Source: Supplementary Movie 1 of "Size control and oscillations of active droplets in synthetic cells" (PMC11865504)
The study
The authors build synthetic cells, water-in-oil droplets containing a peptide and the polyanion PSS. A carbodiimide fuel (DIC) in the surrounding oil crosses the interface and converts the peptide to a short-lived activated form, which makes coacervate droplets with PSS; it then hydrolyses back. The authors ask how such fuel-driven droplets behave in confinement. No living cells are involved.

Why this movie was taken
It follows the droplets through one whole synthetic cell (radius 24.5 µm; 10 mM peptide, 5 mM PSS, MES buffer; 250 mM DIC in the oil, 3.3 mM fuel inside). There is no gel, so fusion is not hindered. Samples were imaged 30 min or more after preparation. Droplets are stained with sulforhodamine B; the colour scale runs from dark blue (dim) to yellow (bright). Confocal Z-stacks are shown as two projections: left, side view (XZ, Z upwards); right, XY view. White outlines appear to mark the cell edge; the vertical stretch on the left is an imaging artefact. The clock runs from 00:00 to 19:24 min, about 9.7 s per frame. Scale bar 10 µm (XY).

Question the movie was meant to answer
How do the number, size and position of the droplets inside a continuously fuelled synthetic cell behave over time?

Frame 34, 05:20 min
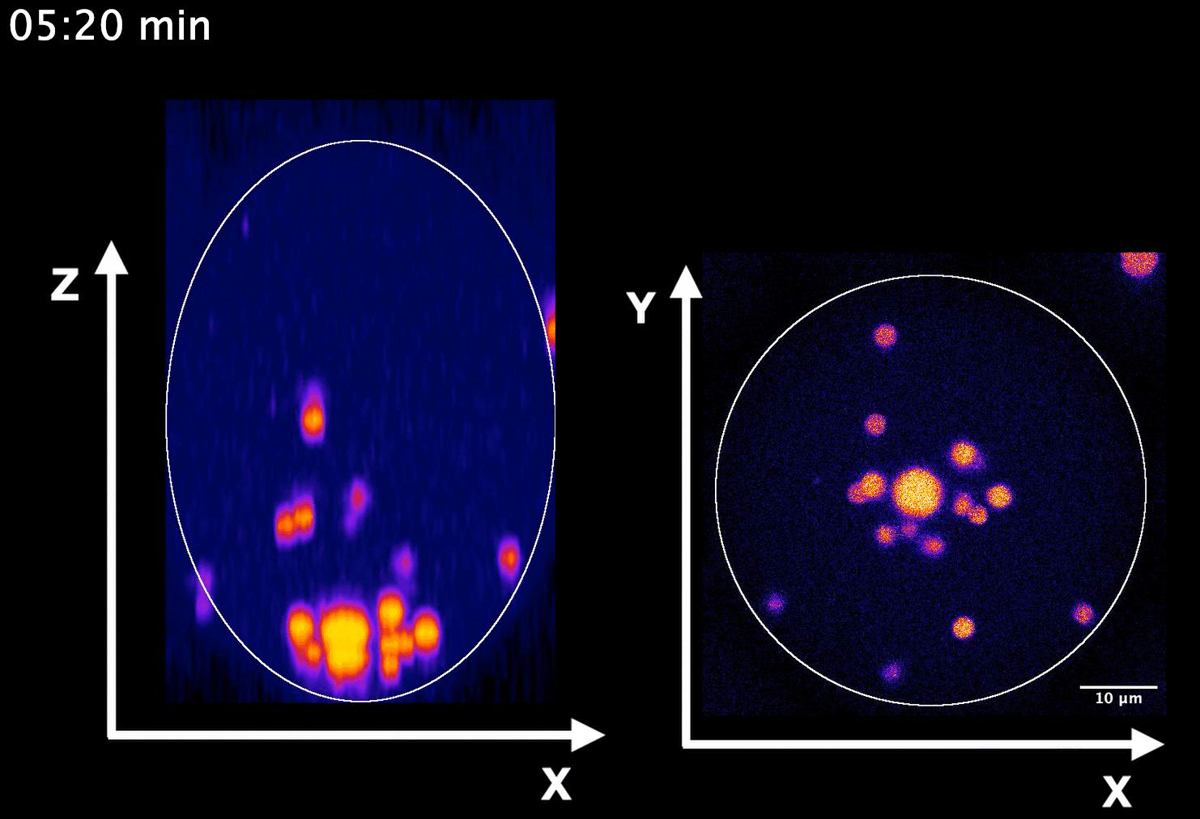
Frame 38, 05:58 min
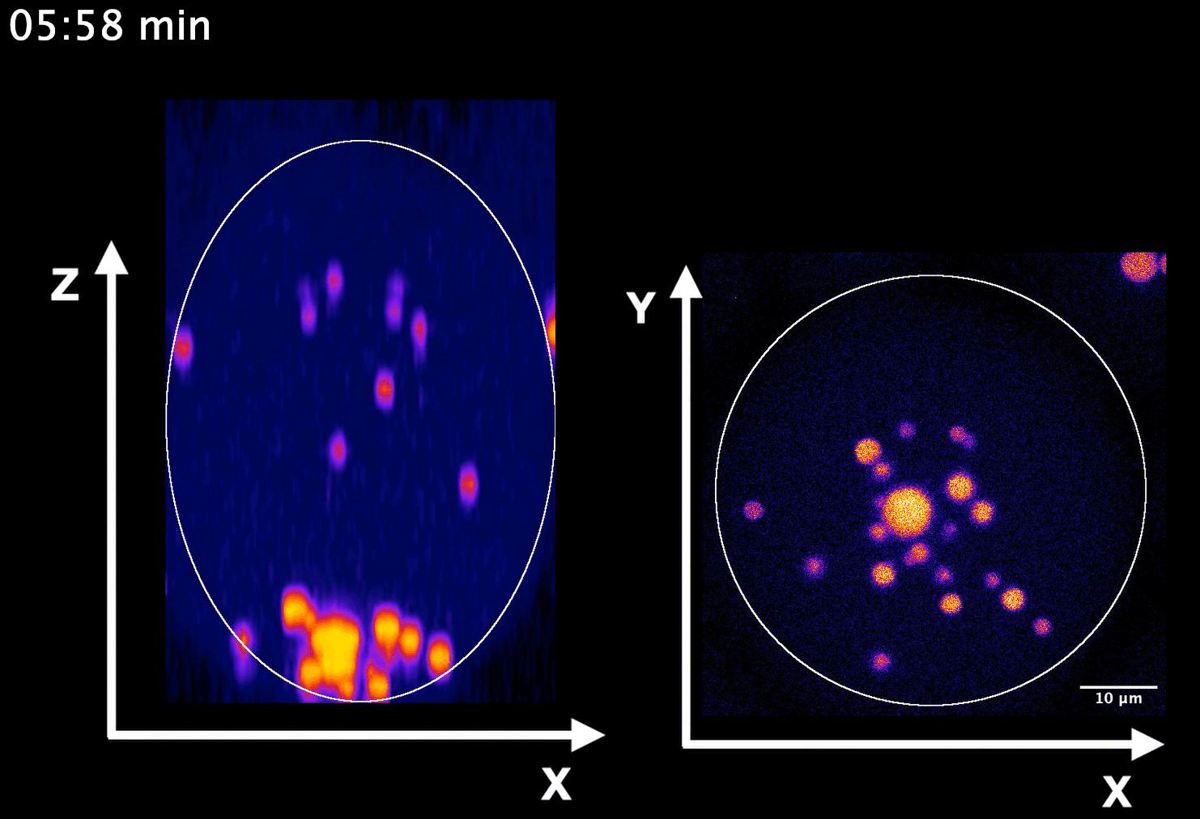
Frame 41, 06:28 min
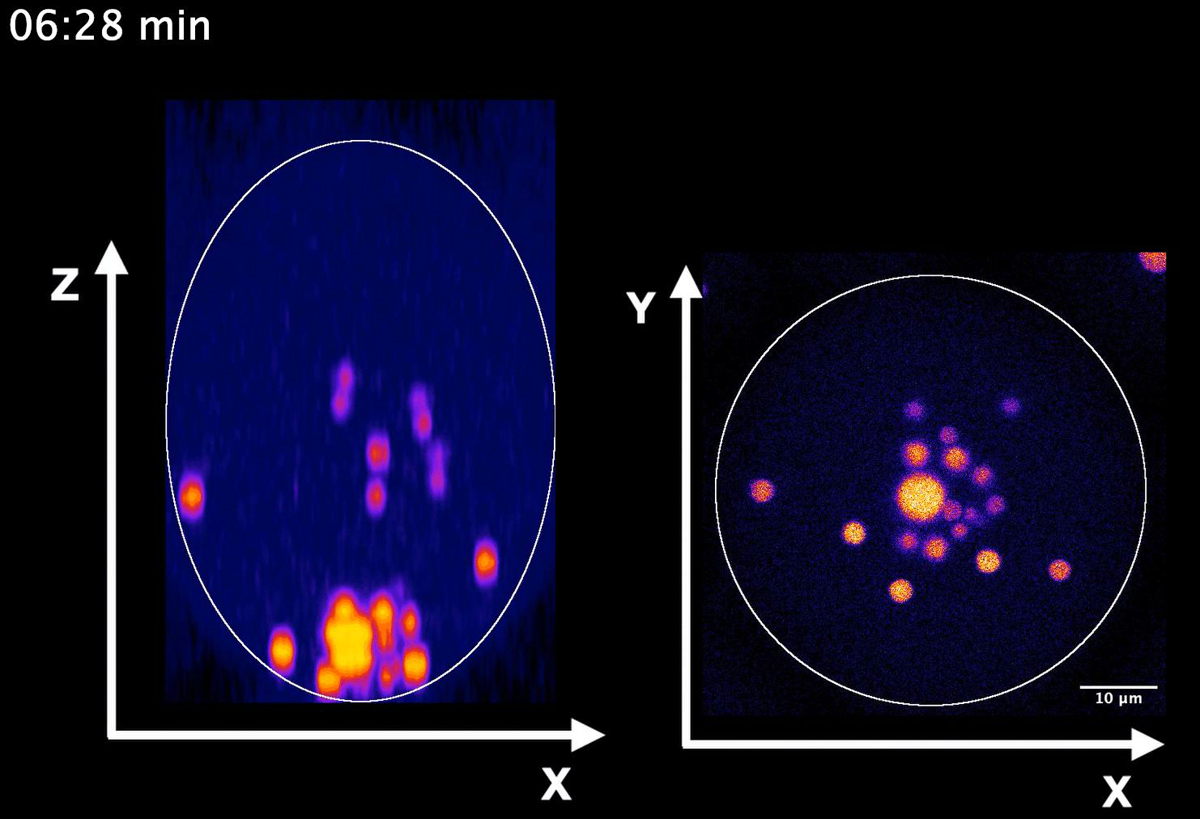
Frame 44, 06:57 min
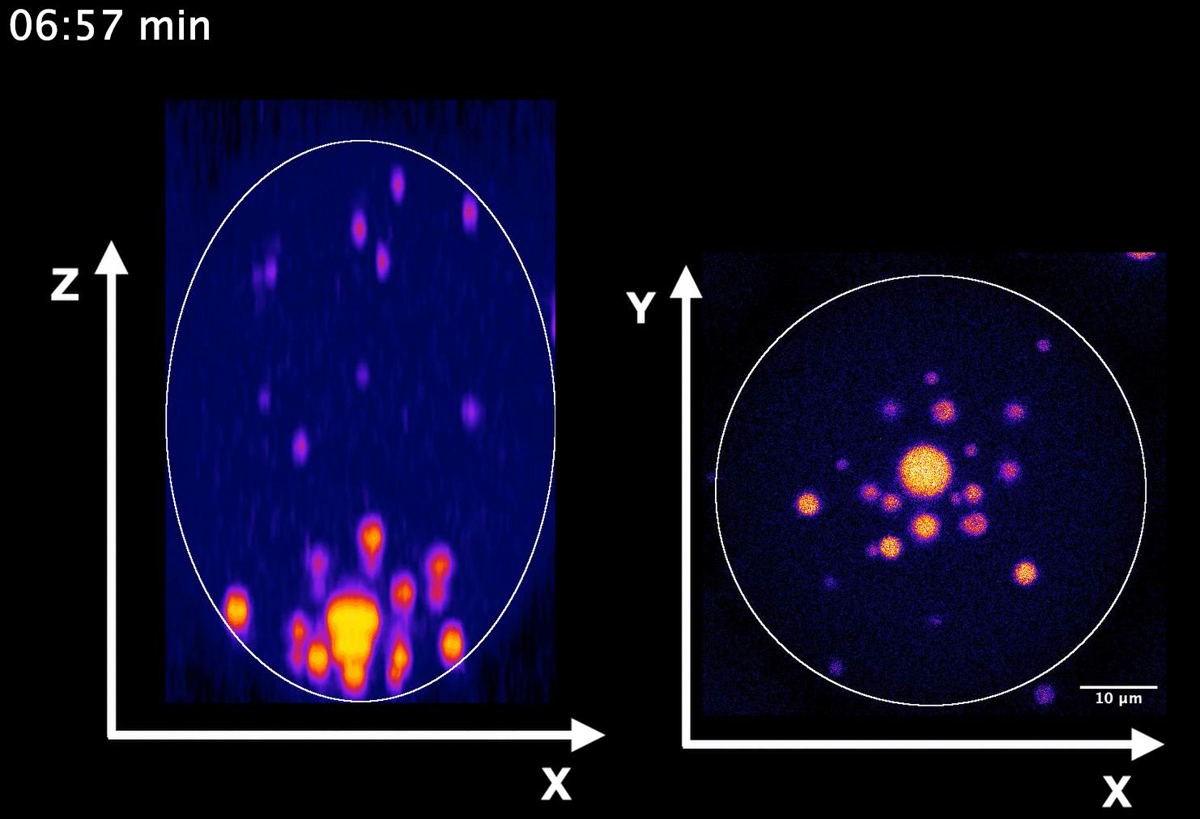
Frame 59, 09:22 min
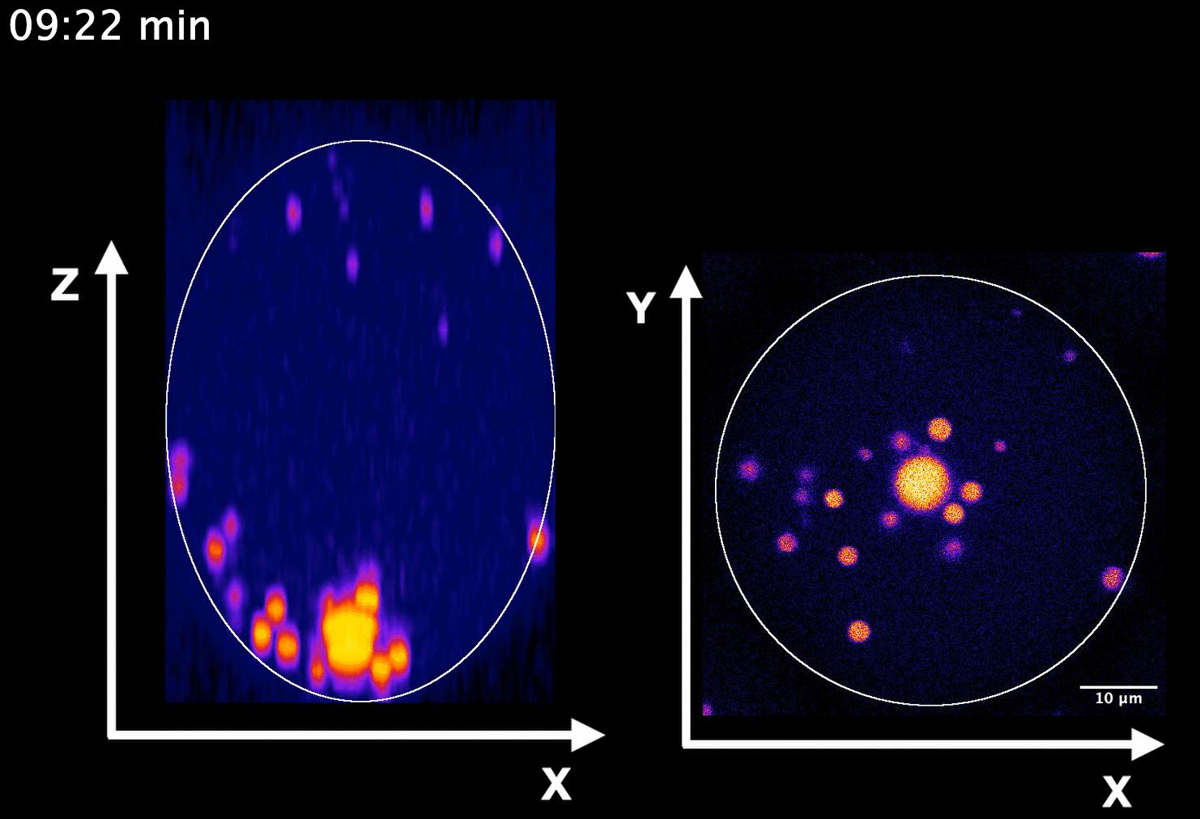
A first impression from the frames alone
The dominant droplet shrinks between fusions while smaller droplets persist or grow, which gives it a size ceiling. Seen: without visible fission its diameter falls from about 6.6 to 5.3 µm (half its volume) in about 100 s, then returns to about 6.9 µm in one step when a touching neighbour disappears at 08:43. The same sawtooth recurs (02:25-04:41, 09:22-11:48, 11:48-15:11), always within about 5.3-7.1 µm, while neighbours of 3-4 µm coexist. Established: passive ripening makes large droplets grow at the expense of small ones and fusion drives toward one droplet. Inference: deactivation in the volume outpaces supply through the surface above some radius, so growth is reversed for the biggest droplet. A local shortage of activated peptide in the crowded pool could do the same.

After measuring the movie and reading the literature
Biggest droplet shrinks between mergers, as reported
In a fuelled artificial cell, the largest internal droplet repeatedly loses volume (once about half) without visible splitting and regains it by merging with neighbours; the paper itself plots and explains this.

What could not be tested comes first. The movie holds projections only, so the 3D plot the first reader asked for cannot be made. Within it, the dominant droplet's loss rate depends on neither its radius nor its neighbours (87 steps, all p>0.4), so this movie alone cannot name the cause.

The observation is real. In one cell, 12 separate declines of 18-49% in volume punctuate the record. The one cited is the largest and the only one near half: 6.89 to 5.50 µm between frames 43 and 52, then 7.21 µm at frame 55 as a touching neighbour disappears with its volume accounted for. Four thresholds agree and brightness is steady.

One part fails. Neighbours 3-4 µm wide do not generally persist or grow; median radius change is near zero below 1.4 µm radius and about -0.3 µm/min for all larger droplets. An apparent zero crossing was a binning bias.

Reaction-set size control with fusion is the best explanation, supported mainly by other data. In gel, loss rises with radius and ignores neighbour distance, although my smallest droplets did not grow significantly and total volume was falling after an EDC burst. A passive droplet does not shrink. The loss rate is within the 0.72 per minute allowed by the deactivation constant.

Movie 5 argues against a fixed ceiling. Its single bottom droplet, about 3 µm in radius, changes by +0.3 to -8.6 µm3/min while alone and by -12 to -22 once a second droplet exists, faster in 6 of 6 cycles. The final 2.9 min alone cost only 2.3 per min. Whether nucleation strictly comes first is less sure: the bend follows the first sighting in 4 or 5 of 6 cycles, depending on threshold. Shared supply would explain this, but the pool is not imaged and only one such cell was filmed.

The finding is not new. The source paper says large bottom droplets shrink between fusions, plots this very cell in Fig. 2E and SI Fig. 15C, gives the passive control in SI Fig. 3, and explains it by surface influx against volume efflux. The nearest other work opened, on the same peptide under batch fuel, reports fusion jumps and first-order shrinkage. Only the timing in Movie 5 is undiscussed in the text I read, and SI Fig. 15A already contains it. I score it low.

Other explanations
1. Local crowding or depletion in the bottom pool (about 12% as main cause). For: the dominant droplet always has close neighbours in the main movie. Against: no correlation of loss with close neighbours; no effect of neighbour distance in gel; in Movie 5 loss speeds up while the only visible competitor inside is still in the upper half (one cycle viewed; bends). Cell-wide competition for supply is not a rival; it fits Movie 5.
2. Bleaching, threshold or Z flattening (under 3%). Against: steady brightness, four thresholds; in Movie 5 XZ height falls together with XY width. For Movie 5 itself, brightness does drift down, so slow decline there may be partly bleaching.
3. Undetected fission (about 2%). Against: smooth falls; new droplets in Movie 5 appear at the top (one cycle viewed).
4. Global fall in activated peptide (about 3%). Against: volume returns with fusion. For: SI Fig. 2B shows total volume of a cell at these conditions oscillating and drifting from about 380 to 320-350 µm3, so total material is not strictly constant.

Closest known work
Nearest: PMC11865504 (source; opened): same cell, observation and mechanism. Nothing is left as new in the finding itself; only the Movie 5 timing is not discussed in the text I read.
PMC9400878 (opened at passages): same peptide, in microfluidic droplets; fusion jumps and shrinkage at a rate constant equal to hydrolysis and independent of volume. Differs: batch fuel running out, no sustained sawtooth.
PMC10582082 (opened at passages): continuously fuelled; cores of large droplets depleted, spherical shells. Differs: core instability, not shrinkage between fusions.
PMC8217494 (opened at passages): active coacervates resist Ostwald ripening; no size ceiling. It cites Zwicker 2015 for theory (not opened).
PMC10104779 (abstract opening only): sizes from nucleation and coalescence; no active shrinkage.

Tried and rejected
Watershed of the main movie split the dominant droplet; replaced by circle fits. A first tracking excluded only upward jumps, biased against growth; a second binned on starting radius and gave an apparent zero crossing near 1.1 µm, which vanished with midpoint binning. So no growth of small droplets is claimed in the main movie. The intensity check in a check had a coordinate error and was redone. Loss rate against radius, number and neighbours in the main movie: null. Pooled frame steps in Movie 5 give -3.9 alone and -14.6 µm3/min with a second droplet. My earlier statement that nucleation precedes shrinkage in all six cycles was too wide: 4 or 5 of 6. Movie 2 is saturated and crudely segmented. The second-largest droplet's fall in frames 104-113 is not identity-tracked and is dropped as evidence.

